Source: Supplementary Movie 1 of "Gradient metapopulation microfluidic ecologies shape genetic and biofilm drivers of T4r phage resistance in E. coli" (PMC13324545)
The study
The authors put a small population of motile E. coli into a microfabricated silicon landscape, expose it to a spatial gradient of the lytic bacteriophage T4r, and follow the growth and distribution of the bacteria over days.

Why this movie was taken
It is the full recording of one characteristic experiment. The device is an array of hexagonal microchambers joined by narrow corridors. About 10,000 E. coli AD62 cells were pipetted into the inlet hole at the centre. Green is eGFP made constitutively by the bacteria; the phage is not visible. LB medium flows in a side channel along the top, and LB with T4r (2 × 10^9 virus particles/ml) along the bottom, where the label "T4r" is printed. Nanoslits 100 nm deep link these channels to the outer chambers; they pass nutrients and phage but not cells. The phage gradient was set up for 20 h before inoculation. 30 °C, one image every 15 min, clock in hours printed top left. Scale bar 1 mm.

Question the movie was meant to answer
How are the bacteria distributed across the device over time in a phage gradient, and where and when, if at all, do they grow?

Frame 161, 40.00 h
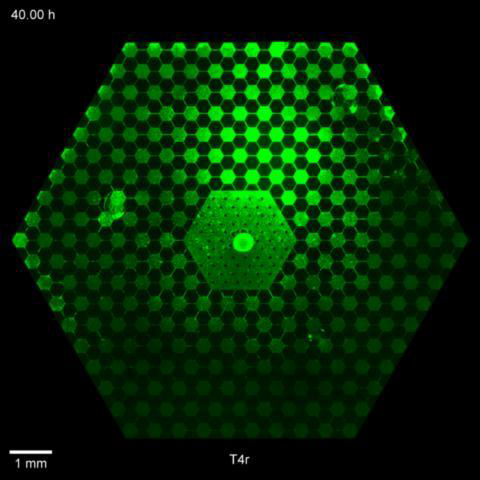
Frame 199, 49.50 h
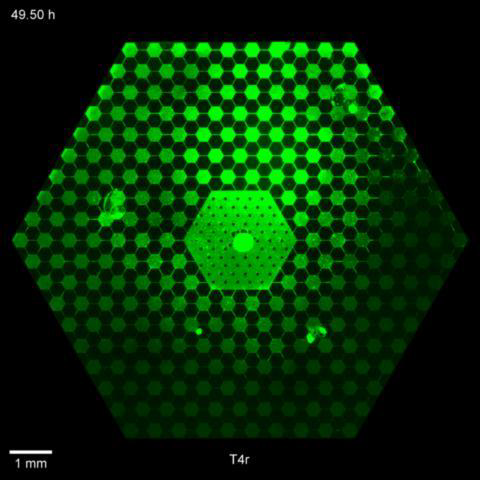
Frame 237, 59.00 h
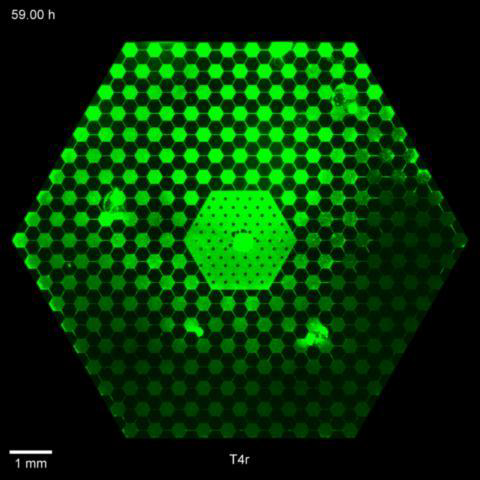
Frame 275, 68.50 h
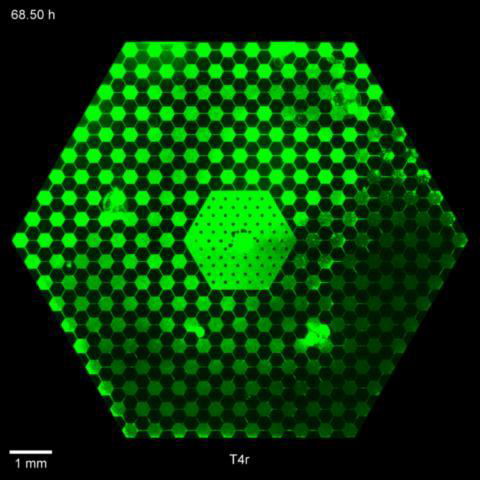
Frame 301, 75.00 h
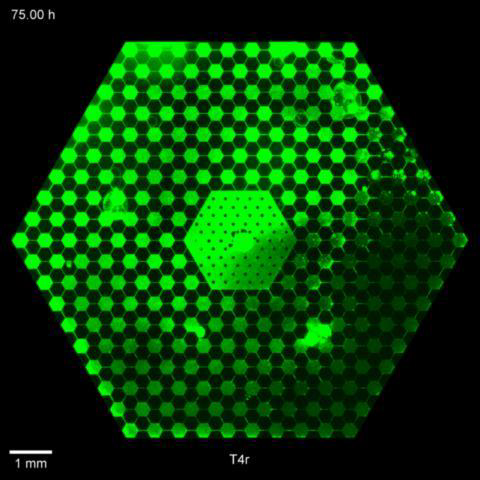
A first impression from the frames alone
A second border wave grows far denser beside the phage source than the first wave that collapsed there. Frames: the first wave on these borders is thin and gives way to smooth, faint signal by about 40-50 h. From about 51-56 h wall-hugging signal returns at separate places, then thickens until the left border chambers are bright down to the T4r-side corner at 75 h. Established: phage kill sensitive cells and so select resistant ones, and the nanoslits feed these same chambers. Inference: the second wave is probably enriched in resistant descendants, possibly from several founders because its patches start apart. Leaked eGFP does not explain a bright signal that starts at the outer wall.

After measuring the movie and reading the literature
Bacteria return, denser, to walls where phage enters
In one experiment bacteria gathered faintly along the walls near the virus supply, and a day later signal there came back brighter in all 18 wall chambers measured on the lower left and bottom, but only 2 of those 18 had first lost more than half their signal, and nobody tested whether the returning cells resist the virus.

What could not be tested comes first: no cells from this border were plated or sequenced, no active phage was measured there, and there is no replicate movie. The cause is therefore inferred.

Motile E. coli use up the food in this tiny maze and swim to the outer nanoslits, the source of fresh medium. On the phage-fed side those slits also deliver T4r, so the best place to eat may be the worst place to be. The movie shows two visits.

The first is faint. From about 21 to 28 h grainy signal hugs the right border, rounds the T4r-side corner and runs along the bottom; a second arm comes down the left border until 36-40 h. It fades strongly on the lower right, where 10 of 10 chambers fall below half their peak. It does so in only 2 of 8 bottom chambers and in 0 of 10 on the lower left. Bottom grains do vanish while a smooth glow stays, which fits lysis with leaked eGFP but does not prove it.

The second visit starts at 50-57 h. Final signal beats the first peak in 18 of 18 lower-left and bottom chambers, by at least tenfold in 8, from small first peaks. On the lower right it reaches only 0.9-1.6 times. So the walls that lost most recovered least, and the reader's title joins a collapse and a return that largely happened in different chambers. The T4r-side left corner comes nearest to showing both. Dark right-hand chambers hold steady, so display scaling is not the cause.

Does the return start in separate places? At low thresholds, yes: the corner lights at 54 h, before the chambers next to it up to 57 h. At 30 grey levels the gap is gone and one front descends from the colonised low-phage side. Separate arrival is likely; separate mutants are not shown.

Are these cells resistant? Probably. All three clones sequenced from such devices grow at MOI 1000, and one is seen reaching phage-side slits in Movie 3. But they were not mapped to this border. Phage exhaustion and non-genetic tolerance remain open. The first right-hand wave also began near the insensitive hot spot, so it may not have been purely sensitive.

Fig. 3a prints the border at 25, 50 and 75 h, and the text notes cells at phage-side slits and probable lysis, but fade and return are not described. The idea is known: with T4 in hydrogel, susceptible cells collapse and less susceptible ones re-form the front. What remains is one ordinary, clear example and an unexplained left-right difference.

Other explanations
1) Phage loss (adsorption, decay, weakening supply) lets sensitive cells regrow: about 15%. For: active phage unmeasured. Against: the Movie 2 model, which ignores consumption, keeps these chambers in the red high range (by eye), and the right side stays dim. 2) Phenotypic tolerance rather than mutation: about 15%; left open for a similar front in PMC13674483. 3) Nutrient cue or departure of cells rather than lysis: about 8%. For: weak onsets at separate sites lie within 50-57 h, and lower-left signal faded little. Against: the phage-free top border rises with no fade (127.9 at 40 h, 192.9 at 75 h). 4) Leaked eGFP, glow or display scaling: about 2% for the left border; part of the early bottom rise may be glow, since chambers brighten at 53.5-55.75 h while wall excess starts at 59-62 h in 7 of 8.

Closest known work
Nearest: PMC13674483 (opened, passages; preprint PMC12873837 also opened, 27). Same: E. coli with T4; at high phage the susceptible population collapses and a less susceptible subpopulation re-forms the chemotactic front. Differs: uniform phage in hydrogel, front cells plated, no phage-fed walls. PMC13685945 (opened, passages; 33): cites resistant mutants colonising lysed domains. PMC9797572 (opened, passages; 39): motile E. coli with T7 on swim plates, co-evolution in space; whether it is the work cited there is my unverified belief. PMC11142369 (opened, passages; 28): preprint of the source. PMC8981919 (search abstract only; 23): spread from low to high drug on chip. Left as new: only the setting, a two-episode time course at phage-fed slits with a left-right difference, in one device.

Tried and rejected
Display rescaling, duplicate or spliced frames: rejected. 'The first wave collapsed there' as a general statement: narrowed, since 0 of 10 lower-left and 2 of 8 bottom chambers fell below half, against 10 of 10 lower-right. Several bright founders: weakened, gap absent at thresholds of 30 and above. Not tested: whether corner geometry biases the strip at the corners. Reading modelled phage levels from Movie 2 hue failed. Movie 3 top and bottom strips were mis-masked by the printed scale or background, so its frames were judged by eye (37).

